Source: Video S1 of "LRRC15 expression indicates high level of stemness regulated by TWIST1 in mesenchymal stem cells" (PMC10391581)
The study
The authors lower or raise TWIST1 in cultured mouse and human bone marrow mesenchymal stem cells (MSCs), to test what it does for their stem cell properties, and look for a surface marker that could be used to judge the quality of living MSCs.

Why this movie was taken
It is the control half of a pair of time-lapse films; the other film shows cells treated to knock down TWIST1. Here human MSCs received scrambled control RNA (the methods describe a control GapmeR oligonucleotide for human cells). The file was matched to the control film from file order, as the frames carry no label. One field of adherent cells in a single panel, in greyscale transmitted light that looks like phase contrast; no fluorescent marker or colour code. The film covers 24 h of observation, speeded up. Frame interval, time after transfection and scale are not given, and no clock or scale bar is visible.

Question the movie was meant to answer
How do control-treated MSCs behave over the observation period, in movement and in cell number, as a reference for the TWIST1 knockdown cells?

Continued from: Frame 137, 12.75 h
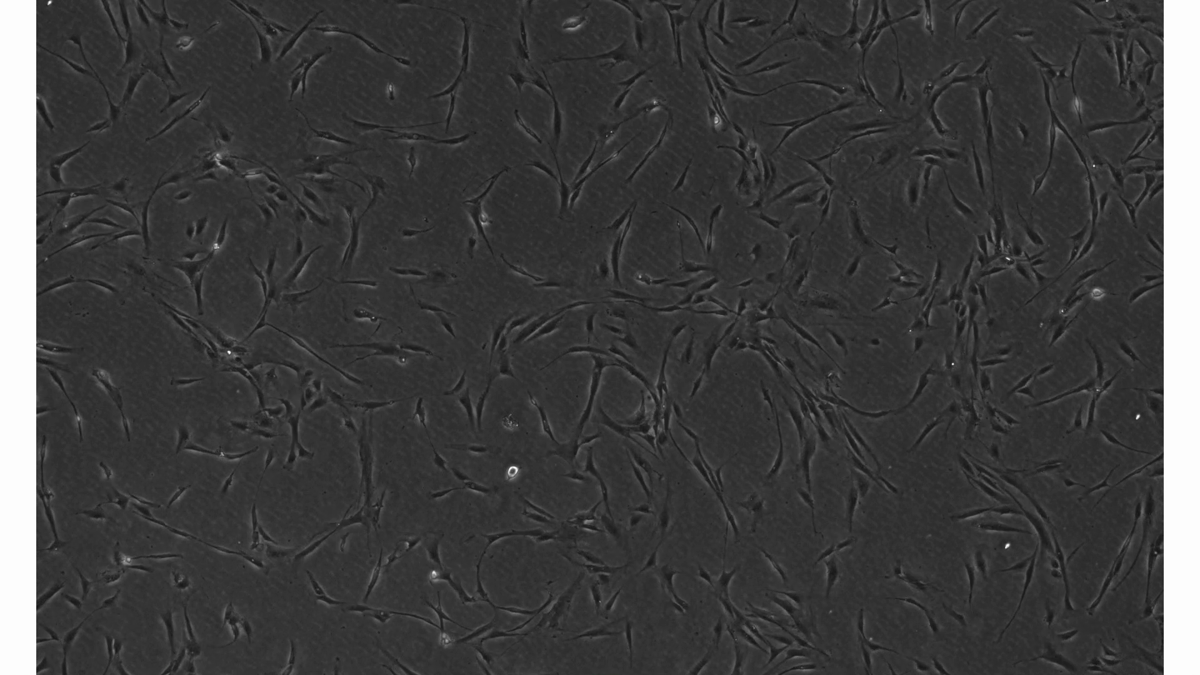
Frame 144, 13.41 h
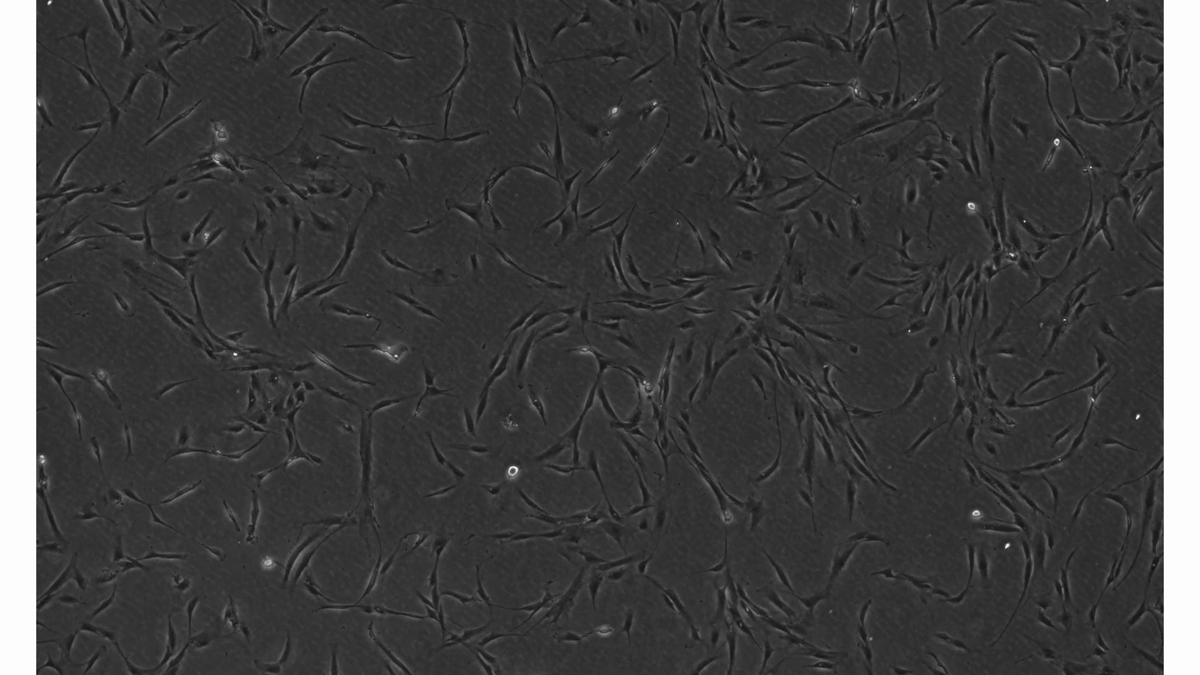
The control MSCs give their clearest run of divisions yet, with splitting and respreading visible at several sites on the left. To the right of the short-cell cluster, one cell was oval at 13.12 h, rounder at 13.22 h, two-part at 13.31 h and spreading by 13.41 h. At the cluster's lower edge a smaller bright cell also became a pair at 13.31 h and was flat by 13.41 h, while a cell at the left margin reached the paired stage only then. Their staggered timing again points to independent cell cycles.

Above the cluster, a branched strand lost its lower link at about 12.94 h, just before a cell at its fork became a sphere at 13.12 h. Short, flat cells replaced it by 13.31 h and elongated into spindles. Mitotic adhesion loss may thus help break contacts, alongside migration, and daughters probably repolarise quickly. Newly rounded cells elsewhere remain unresolved. The long ribbon cell from the former streaked pair stays stretched between neighbours at both ends. Detected cell bodies are about 1.8 times the starting number.

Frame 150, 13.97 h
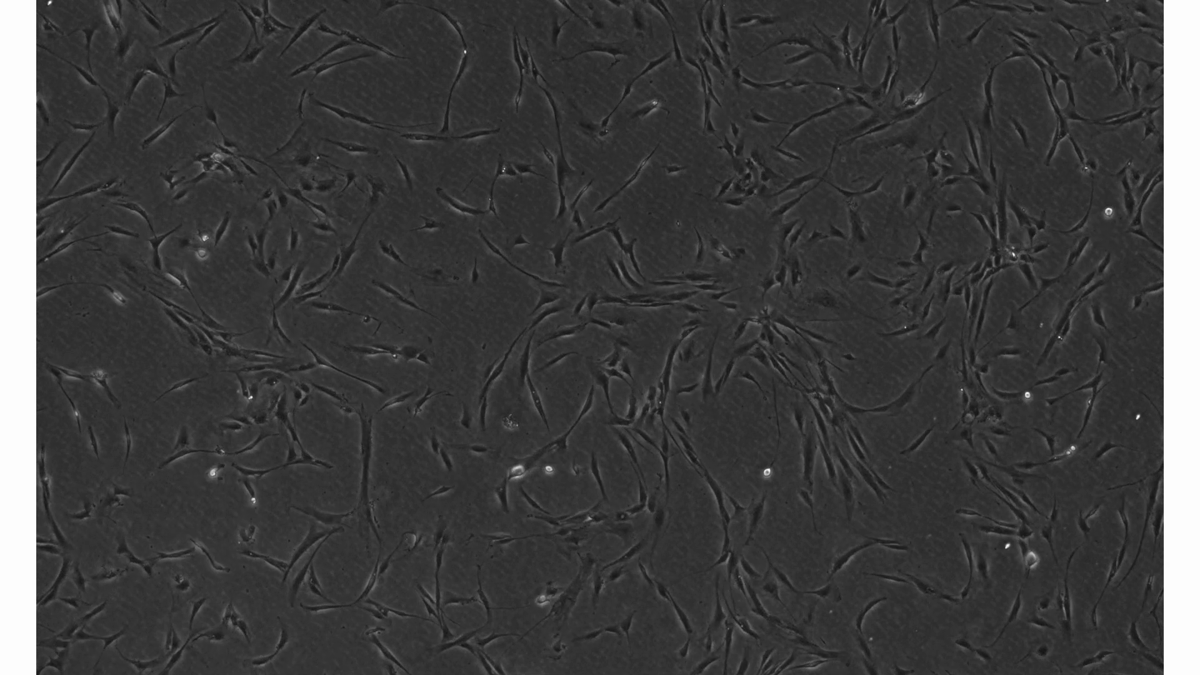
The control MSCs are still dividing out of step, and one at the left now shows the whole cycle of shape change. A lone spindle became oval by 13.69 h, a sphere by 13.78 h, paired by 13.88 h and two narrow cells side by side by 13.97 h. Another, above it, was round at 13.78 h, a doublet at 13.88 h and flat by 13.97 h. Respreading within minutes suggests that the daughters regrip the substrate quickly, probably as cortical tension falls and integrin adhesions reform.

To their right, two spindles meeting in a V lost that junction as a cell at its tip rounded by 13.59 h and gave way to short, flat cells, further support that mitotic release helps remodel contacts.

Below centre, spindles crawled up to the long-rounded bright cell and were touching it by 13.69 h, when its outline became oval. The second bright body beside it is one of these neighbours: a spindle that brightened at 13.88 h and was a sphere by 13.97 h, a likely mitotic entry. The old bright cell has still not split. Detected cell bodies are about 1.8 times the starting number.

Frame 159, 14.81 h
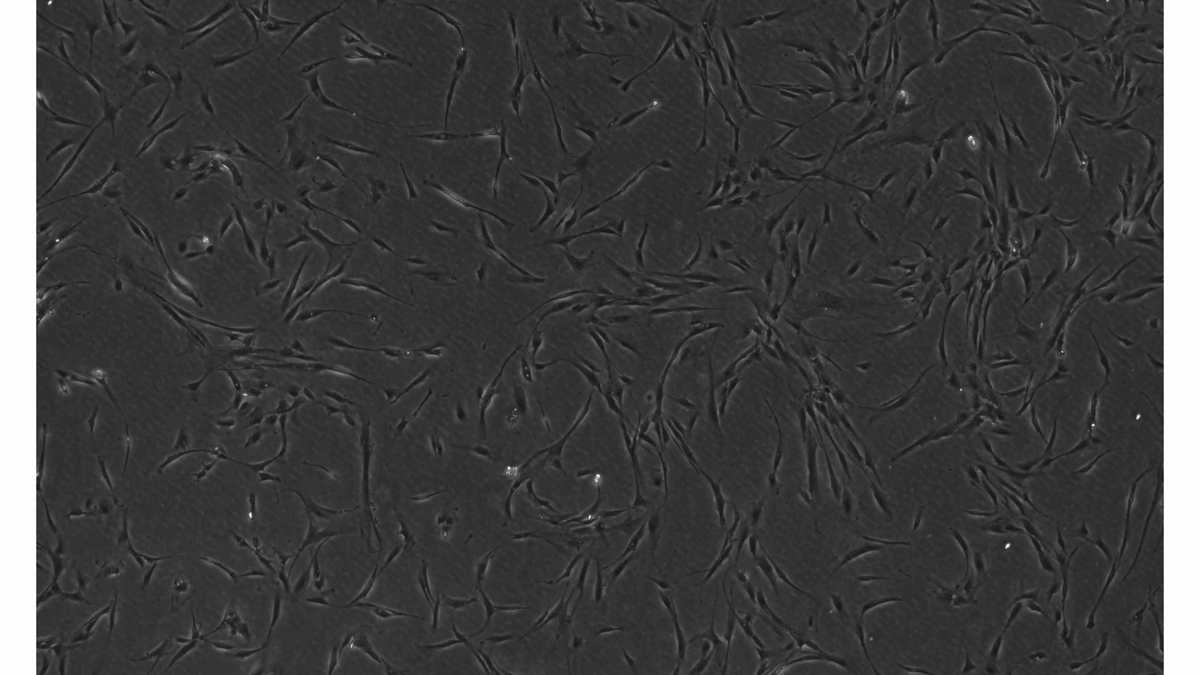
The control MSCs continue dividing out of step, and one above the left-hand stream shows the sequence clearly: its cell body brightens by 14.44 h, rounds by 14.53 h, is two-part by 14.62 h and has been replaced by spindles by 14.81 h. A nearby cell, round at 14.25 h, was already a narrow, flattening pair by 14.44 h. Daughters thus probably rebuild adhesions and regain polarity within minutes of cytokinesis. Nearly all the cells that were round on the right at 13.97 h had also flattened by 14.25 h, while others rounded after them.

Below centre, the newly rounded neighbour was two-part at 14.06 h and flat by 14.25 h, and another cell close by did the same between 14.16 and 14.44 h. The long-rounded cell they touched stayed oval past 14.6 h and then broke into lobes by 14.81 h, with no daughters. Such blebbing points to death rather than a slow division.

The branched strand at the left has reshaped into an arc, so contacts keep shifting. Fewer cells are round now, possibly by chance, yet detected cell bodies have reached about 1.9 times the starting number.

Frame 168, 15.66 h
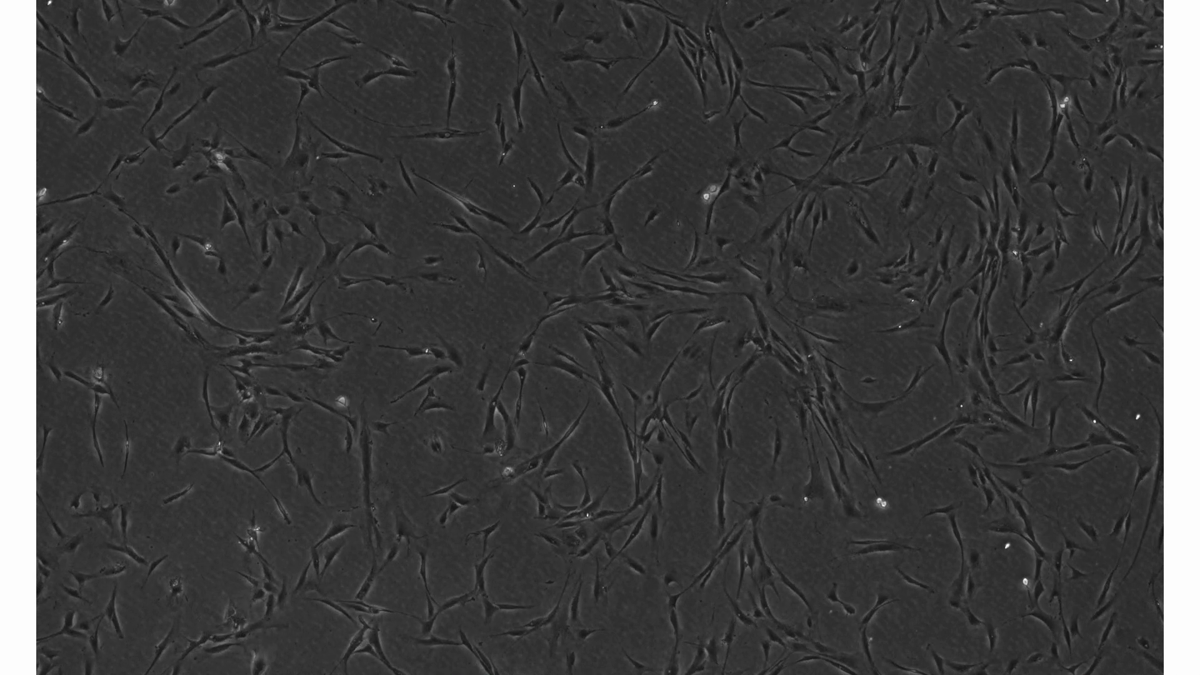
The control MSCs keep dividing out of step, and daughters seem to join neighbouring strands almost as soon as they respread. At the free end of the left-hand stream, a spindle had rounded by 15.00 h, was still compact at 15.19 h and had given way to short, flat cells in line with the stream by 15.38 h. Above it, a lone spindle rounded by 15.00 h while keeping a thin tail, probably a retained adhesion. It was flattening by 15.19 h, and by 15.38 h flat cells lay there in an end-to-end strand.

Other rounded cells at the upper right and lower right also flattened, while new ones, including a two-part form above centre and a sphere at the lower right, appeared by 15.66 h. Last interval's dip therefore looks like chance rather than slowing.

Below centre, the cell that blebbed has shrunk to a small bright remnant with no daughters, which favours death. At the lower left, a spindle carrying a bright body at its tip crawled into a small group of cells between 14.8 and 15.2 h, and together they now look star-shaped; the bright body may be debris or a dying cell. Detected cell bodies are now about twice the starting number.

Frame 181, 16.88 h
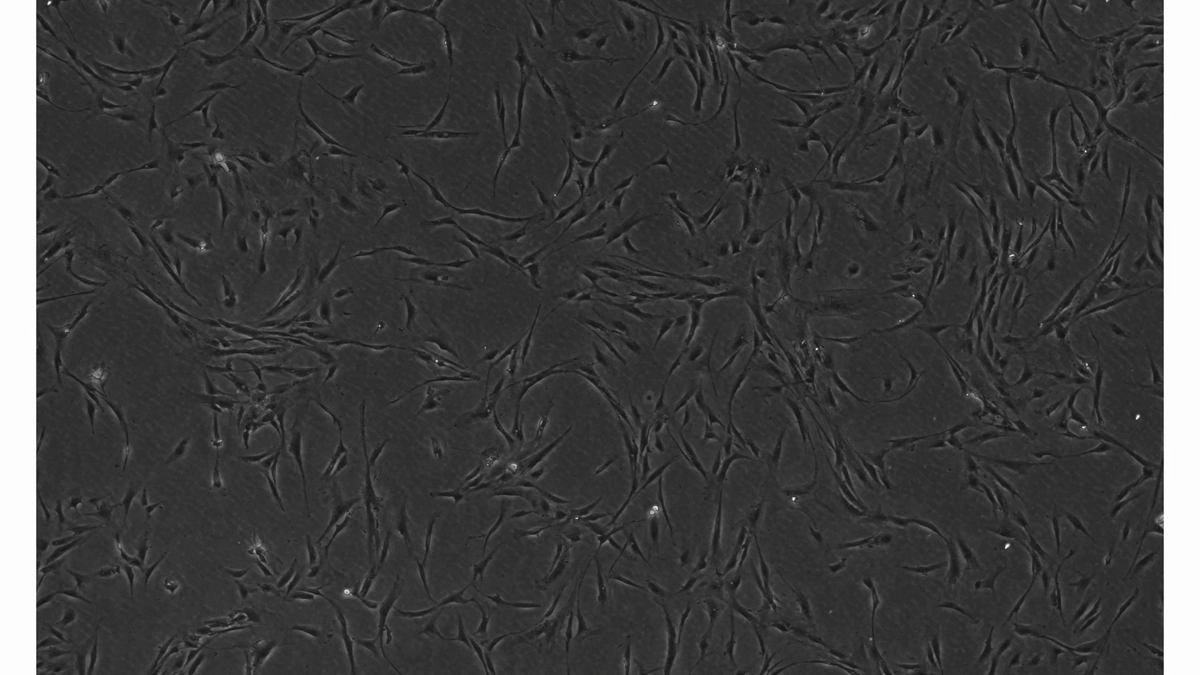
The control MSCs keep dividing out of step, and the left-hand stream is now bridging gaps to its neighbours. The rounded forms seen above centre and at the lower right have given way to flatter cells, supporting division. Under the stream, a round cell at a spindle's end was still compact at 15.84 h and replaced by slender cells by 16.03 h. Farther right, another was round at 16.03 h, flattening at 16.31 h and spread by 16.50 h. Above the stream, an oval cell became two-part by 16.50 h but was still only partly flat at 16.69 h, so respreading speed varies.

The stream's free end met a strand to its right by 16.03 h and has stayed joined since, even as a cell at that strand's far end rounded and flattened. Links can thus outlast a nearby rounding. The branched cell below instead released its left-hand contact after 16.69 h.

The long ribbon cell below the stream's right end is thinning at its upper half as its body slides down, probably starting to pull out of its upper anchorage. Below centre, the small round remnant of the blebbed cell persists beside older ragged debris, without splitting. Detected cell bodies are about 2.1 times the starting number.

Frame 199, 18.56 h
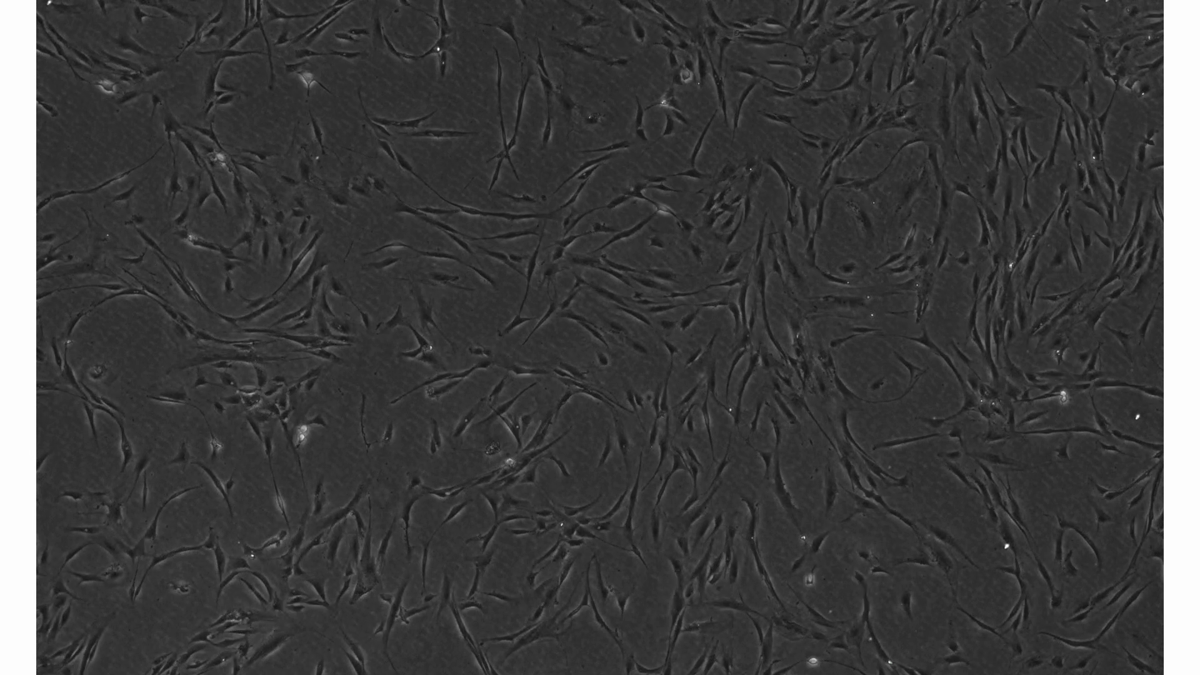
The control MSCs keep dividing and crawling, and the left-hand stream has lost its bridge. The link to the strand on its right was a thin thread at 17.34 h and gone by 17.53 h, leaving a widening gap, so it held for about 1.4 h. Probably pulling from both sides outlasted the adhesion between the cells.

Below the gap, the long ribbon cell has pulled itself apart from its upper anchorage. Its body slid down while its upper half thinned to a thread, and the two separated at about 17.2 to 17.5 h. The thread has stayed in place since, so it is probably a tail left behind when rear adhesions failed to release. At the edge of the stream, a broad, thin cell with long streaks that had kept its place for most of the film has shifted toward the left margin, again leaving fine streaks behind.

Near the thread, a spindle's body rounded by 18.38 h and is two-part at 18.56 h while still holding a long process, a probable division. Lower down, bright rounded cells at 16.88 and 17.72 h each flattened within 0.3 h. More short spindles now crowd there, and detected cell bodies are about 2.3 times the starting number.

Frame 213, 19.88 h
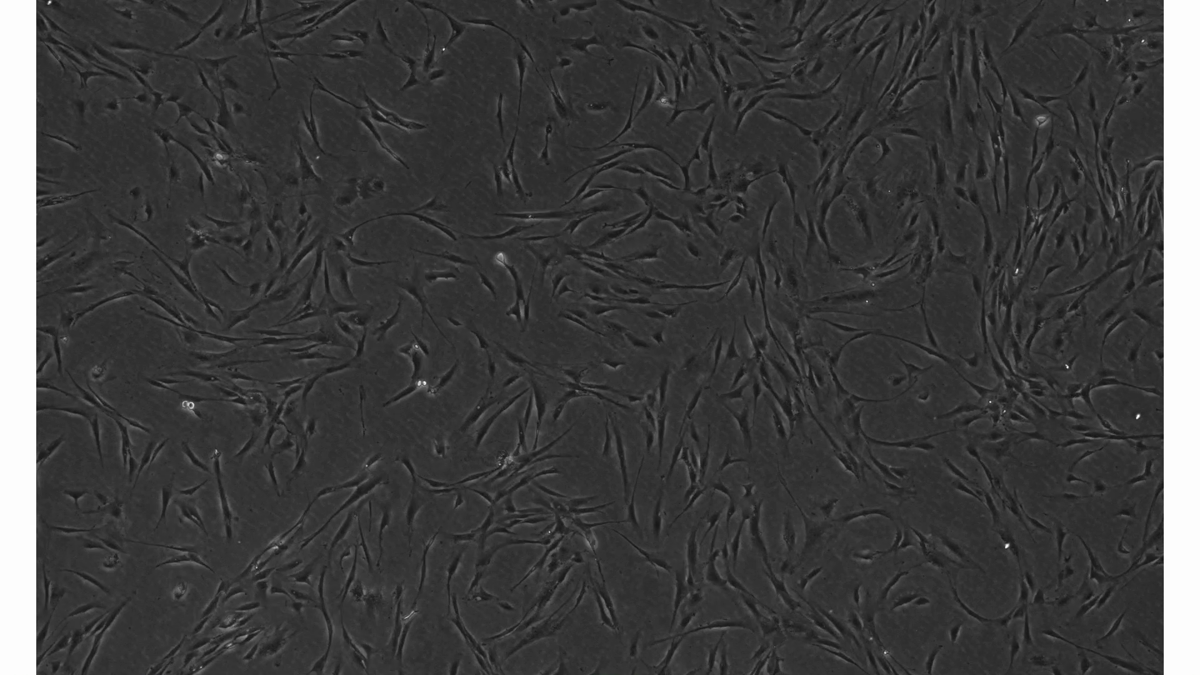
The control MSCs are still dividing out of step and quickly placing the new cells in strands. At the left edge of the left-hand stream, one cell was phase-bright and round by 19.41 h, still compact at 19.69 h and two-part by 19.88 h, fitting a mitosis caught at cytokinesis. At the lower left, another was compact at 18.75 h, a flattening pair at 19.03 h and spread by 19.22 h. Spindles there then lined up into a long diagonal file, which probably includes its daughters, guided by contact along neighbouring cells.

The thin thread below the former bridge has stayed put for over two hours while a small cell by its lower end moved off to the file. That supports a tail left behind by the ribbon cell.

Below centre, the round remnant beside the ragged debris has lost its clear outline without daughters, favouring degeneration. Detected cell bodies are about 2.3 times the starting number.

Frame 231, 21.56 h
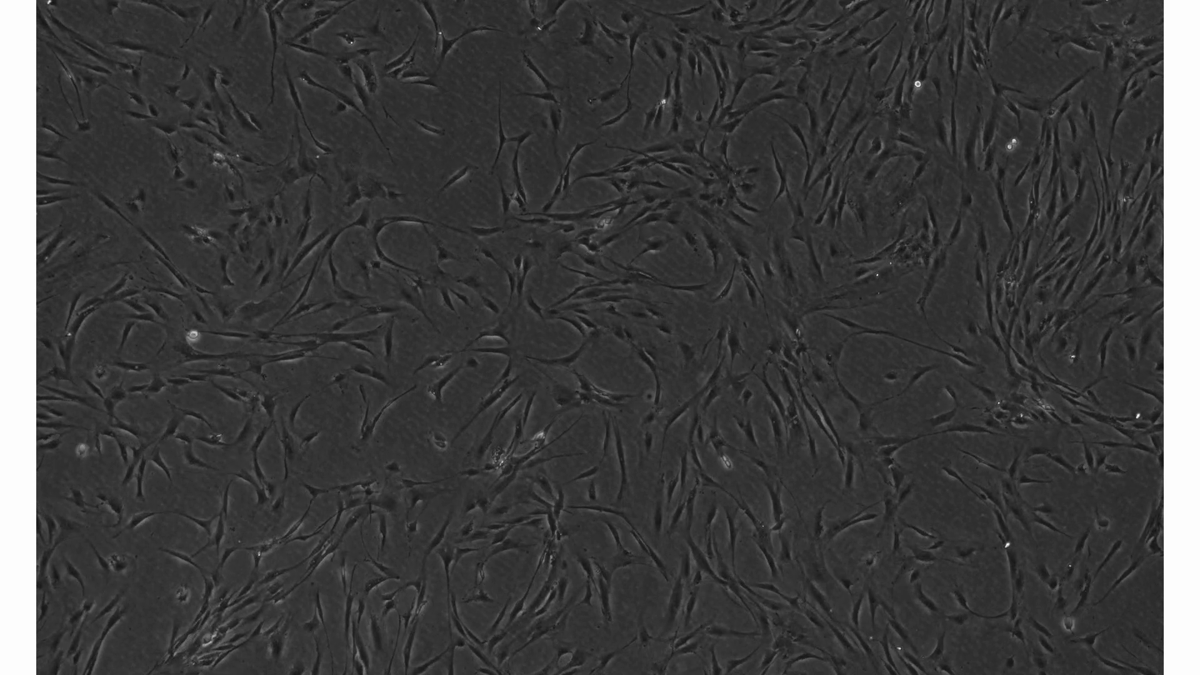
The control MSCs are still completing divisions out of step. The two-part cell at the left edge of the left-hand stream had become a narrow, flattening pair by 20.16 h and was no longer distinguishable by 20.44 h, supporting the cytokinesis reading. Beside the diagonal file, another cell was bright and compact at 20.16 h, round at 20.44 h, still compact at 20.72 h and replaced by flat cells by 21.00 h. A cell rounding at the file's upper end also flattened by 20.72 h. Short, branched cells then linked this end to the strand on its right, so new daughters may be helping bridge gaps.

The thin thread has stayed put, and a migrating spindle reached its lower end by 21.00 h and held there in a V. It may be gripping the left-behind tail, which would make the remnant a foothold for another cell.

A sphere on the stream at 21.56 h has just rounded, fate unknown. Detected cell bodies are about 2.5 times the starting number.

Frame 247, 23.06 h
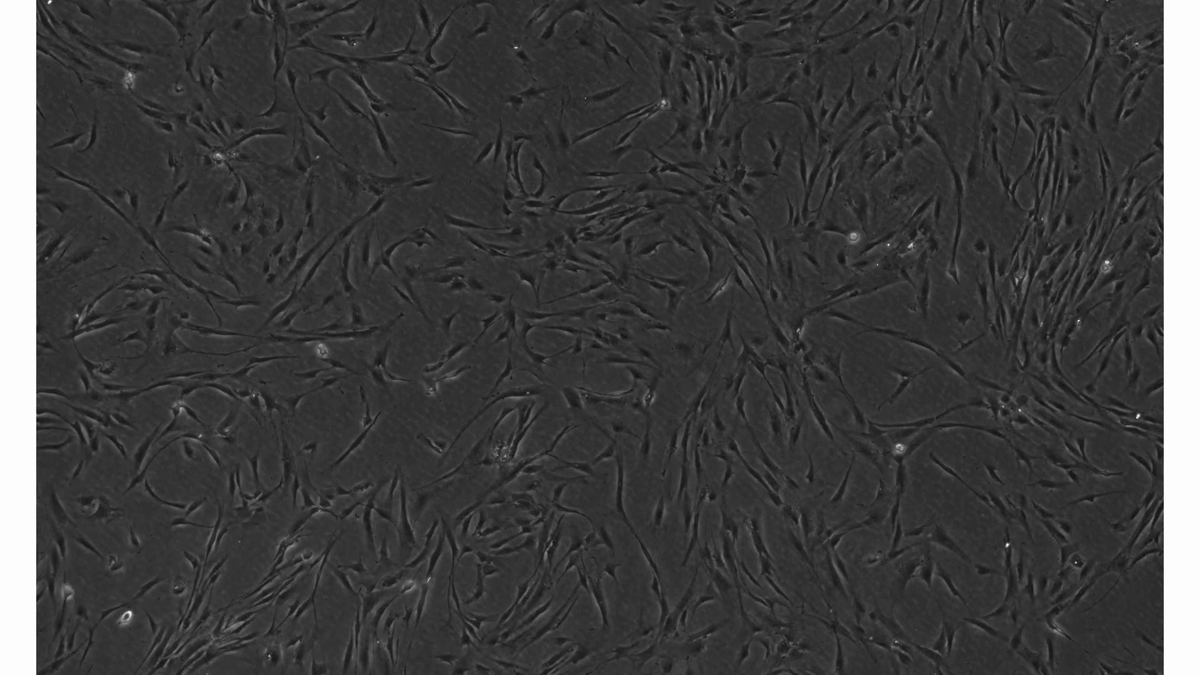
The control MSCs are still dividing out of step. The sphere on the left-hand stream had flattened by 21.84 h into a dark cell at the stream's end, too soon to have been loosely attached for long, though two daughters cannot be told apart. Near the top of the diagonal file, another cell was round at 22.03 h and flattening by 22.22 h. Above the stream, one stayed bright from 22.31 to 22.59 h, was fading at 22.78 h and was flat by 23.06 h, so exit times vary. New spheres, including one just below the stream, have unknown fates.

Below the stream, two long processes hanging side by side had their lower ends closed into a loop by 22.31 h; short upright cells crowd there by 23.06 h, from migration, division or both.

The V at the thin thread has closed into one long, slender spindle. The migrating cell probably aligned along the left-behind thread or took it up, though a residual process of its own cannot be excluded. Detected cell bodies are about 2.6 times the starting number.

